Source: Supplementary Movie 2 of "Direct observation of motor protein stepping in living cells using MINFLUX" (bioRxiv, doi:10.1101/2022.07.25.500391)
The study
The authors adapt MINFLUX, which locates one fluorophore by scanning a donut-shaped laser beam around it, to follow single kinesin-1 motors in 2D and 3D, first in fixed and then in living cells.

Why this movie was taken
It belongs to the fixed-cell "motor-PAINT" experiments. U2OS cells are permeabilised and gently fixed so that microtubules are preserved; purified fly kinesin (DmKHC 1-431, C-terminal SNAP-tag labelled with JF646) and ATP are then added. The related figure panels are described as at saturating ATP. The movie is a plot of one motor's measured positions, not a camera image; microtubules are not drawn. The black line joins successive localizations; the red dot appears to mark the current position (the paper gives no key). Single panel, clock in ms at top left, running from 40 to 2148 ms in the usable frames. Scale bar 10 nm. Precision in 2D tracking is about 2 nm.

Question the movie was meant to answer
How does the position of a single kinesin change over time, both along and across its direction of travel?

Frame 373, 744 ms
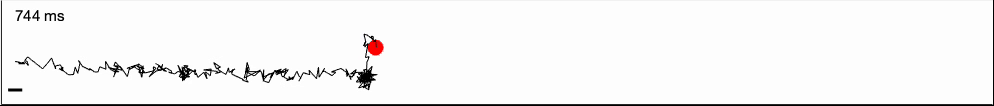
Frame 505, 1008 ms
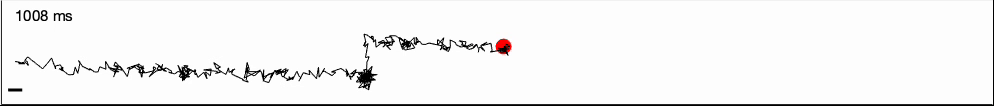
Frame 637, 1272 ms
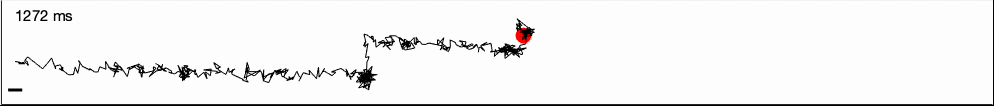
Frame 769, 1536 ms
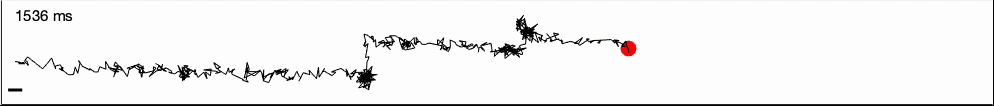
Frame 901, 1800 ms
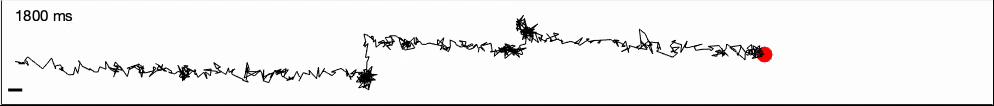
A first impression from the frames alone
The held-up motor's dye visits the same second spot twice, behind and to one side of the main cluster. Seen: in the close-up the dye leaves the main cluster by 1244 ms for a patch about 6 nm back and about 6 nm aside, is back near the main cluster by 1272 ms, and returns to nearly the same patch between 1304 and 1364 ms. The two visits overlap and form a lobe distinct from the main cluster. Known: one protofilament is 5-6 nm over and one tubulin dimer is 8 nm along. Inference: repeated visits to one place suggest two preferred states rather than random scatter. One option is a motor or loosely held head hopping to a diagonal neighbouring lattice site and back. Another is a stalk with two preferred orientations. The offset is close to lattice spacing, but the patch itself spreads over some 10 nm.

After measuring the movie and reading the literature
A stalled motor's dye strays aside and returns
In one pause of one kinesin track the dye strayed about 9 nm back and sideways twice and returned, but the motion is not explained by a simple switch between two fixed spots, and the cause cannot be told from the movie.

A kinesin blocked on its track may simply wait, or may try sites around it. The first reader saw the dye visit one second spot twice during a pause and inferred two preferred states. What speaks against that comes first: a clean two-state switch does not describe this pause. The tests that would name a cause, photon counts and a head-labelled motor, cannot be run on a plotted track.

The excursions are in the plot: two in one stall. In the second stall (1138-1414 ms) the dye leaves at 1254-1270 and about 1310-1334 ms and returns each time. The same lobe is drawn, unmarked, in Fig. 1G. The visits centre 7.3 nm back and 4.7 aside, then 5.0 back and 8.2 aside. That 4 nm difference looked significant until I allowed for correlated motion; then p is 0.055-0.17. Whether the spot is the same is undecided.

One position with slow, correlated wander fits better than two, three or four states (BIC 683 against 717, 710, 731). The test would have recognised a true two-state track: it did so in 25 of 25 simulations. It has a blind side, however: it also chose wander in 20 of 20 simulations of hopping among five sites. So two fixed states are disfavoured, while several sites are not excluded. Slight correlation left inside five epochs points weakly to wander.

The behaviour is not general. The first stall of this track needs no wander, which is awkward for a stalk that is always flexible. Among four other movies, none shows repeated visits; movie 3 shows one milder lobe. Five of six exact position repeats in the moving track fall in this stall, so localization gaps, and thus an optical cause, remain possible.

I put tether or stalk motion first at about 40%, several lattice sites at 25%, an optical cause at 20%, and a true two-position switch at 15%. The description rests on one stall of one motor; the mechanism is untested.

The paper says side-stepping often follows stalling, perhaps to pass road blocks, and explains zigzag walking by an off-centre label. The nearest paper opened, on MINSTED tracking, reports a kinesin head going 7 nm aside and 6 nm back while walking. What is left as new is small: a straying and return during a stall, seen with a stalk-end dye on a cell's own microtubule.

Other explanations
1. Hopping or slipping among several neighbouring lattice sites (about 25%). For: offsets near lattice size (established: 8 nm dimer, 5-6 nm protofilament); abrupt edges of B; several epoch means; published fleeting side moves (PMC11009101); not excluded by BIC. Against: dye is on the stalk end; residual correlation remains after five epochs.
2. Tracking or brightness artefact (about 20%). For: 5 of 6 exact repeats fall in this stall, suggesting localization gaps; Fig. S1 shows precision and localization time worsen with fewer photons or lower signal. Against: a milder lobe in movie 3. Needs photon counts and CFR.
3. Two stalk or label orientations, or one diagonal site and back (together about 15%). For: paper's off-axis-label zigzag of 3-6 nm (Fig. S2C); same-spot return not excluded once correlation is allowed (p = 0.055-0.17). Against: two-state BIC 717-725 vs 683, and 25 of 25 simulated two-state tracks would have favoured two states.
4. Static noise: rejected (753 vs 683). Stage drift: unlikely, since motion reverses in tens of ms (inference); no fiducial to test it.

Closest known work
PMC11009101 (MINSTED; passages opened), nearest: kinesin-1 'seemed to fleetingly switch to another protofilament before going back', 7 nm then 6 nm, Fig. 2h. Same: brief reversed side excursion. Differs: head label, in vitro, while walking, reversed with a forward step. Left as new: excursions with a backward part during a stall, dye on the stalk end, on a cell's microtubule, n = 1 stall.
PMC11136979 (MINFLUX, fixed neurites; passages opened): off-axis substeps and microtubule switching; no stall excursions in the passages read.
PMC7732724 (backslips under load; passages opened): leaves open whether the same protofilament is rebound.
PMC6783262 (obstacles; passages opened): single kinesin-1 pauses or sticks at obstacles; no nm-scale excursions in the passages read.
Schneider et al. 2015 (roadblock side-shifting): seen only as a citation.

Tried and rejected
My first report said the two visits were shown to be different spots; withdrawn, because the permutation test ignored serial correlation (p rises to 0.055-0.17). It also let the BIC result count against lattice hopping; withdrawn except for two-state hopping. Gaussian mixtures ignoring time favoured two clusters for frames 569-683 (602 vs 618), which is for the first reader, but they ignore correlation. Piecewise segmentation gave four segments and did not isolate visit A. My first duplicate count left out the dot's rows; redone in a check. Epochs and visits were chosen after seeing the data. Dot positions are quantised to about 0.7 nm and sampled at 4 ms; the drawn line has more vertices.

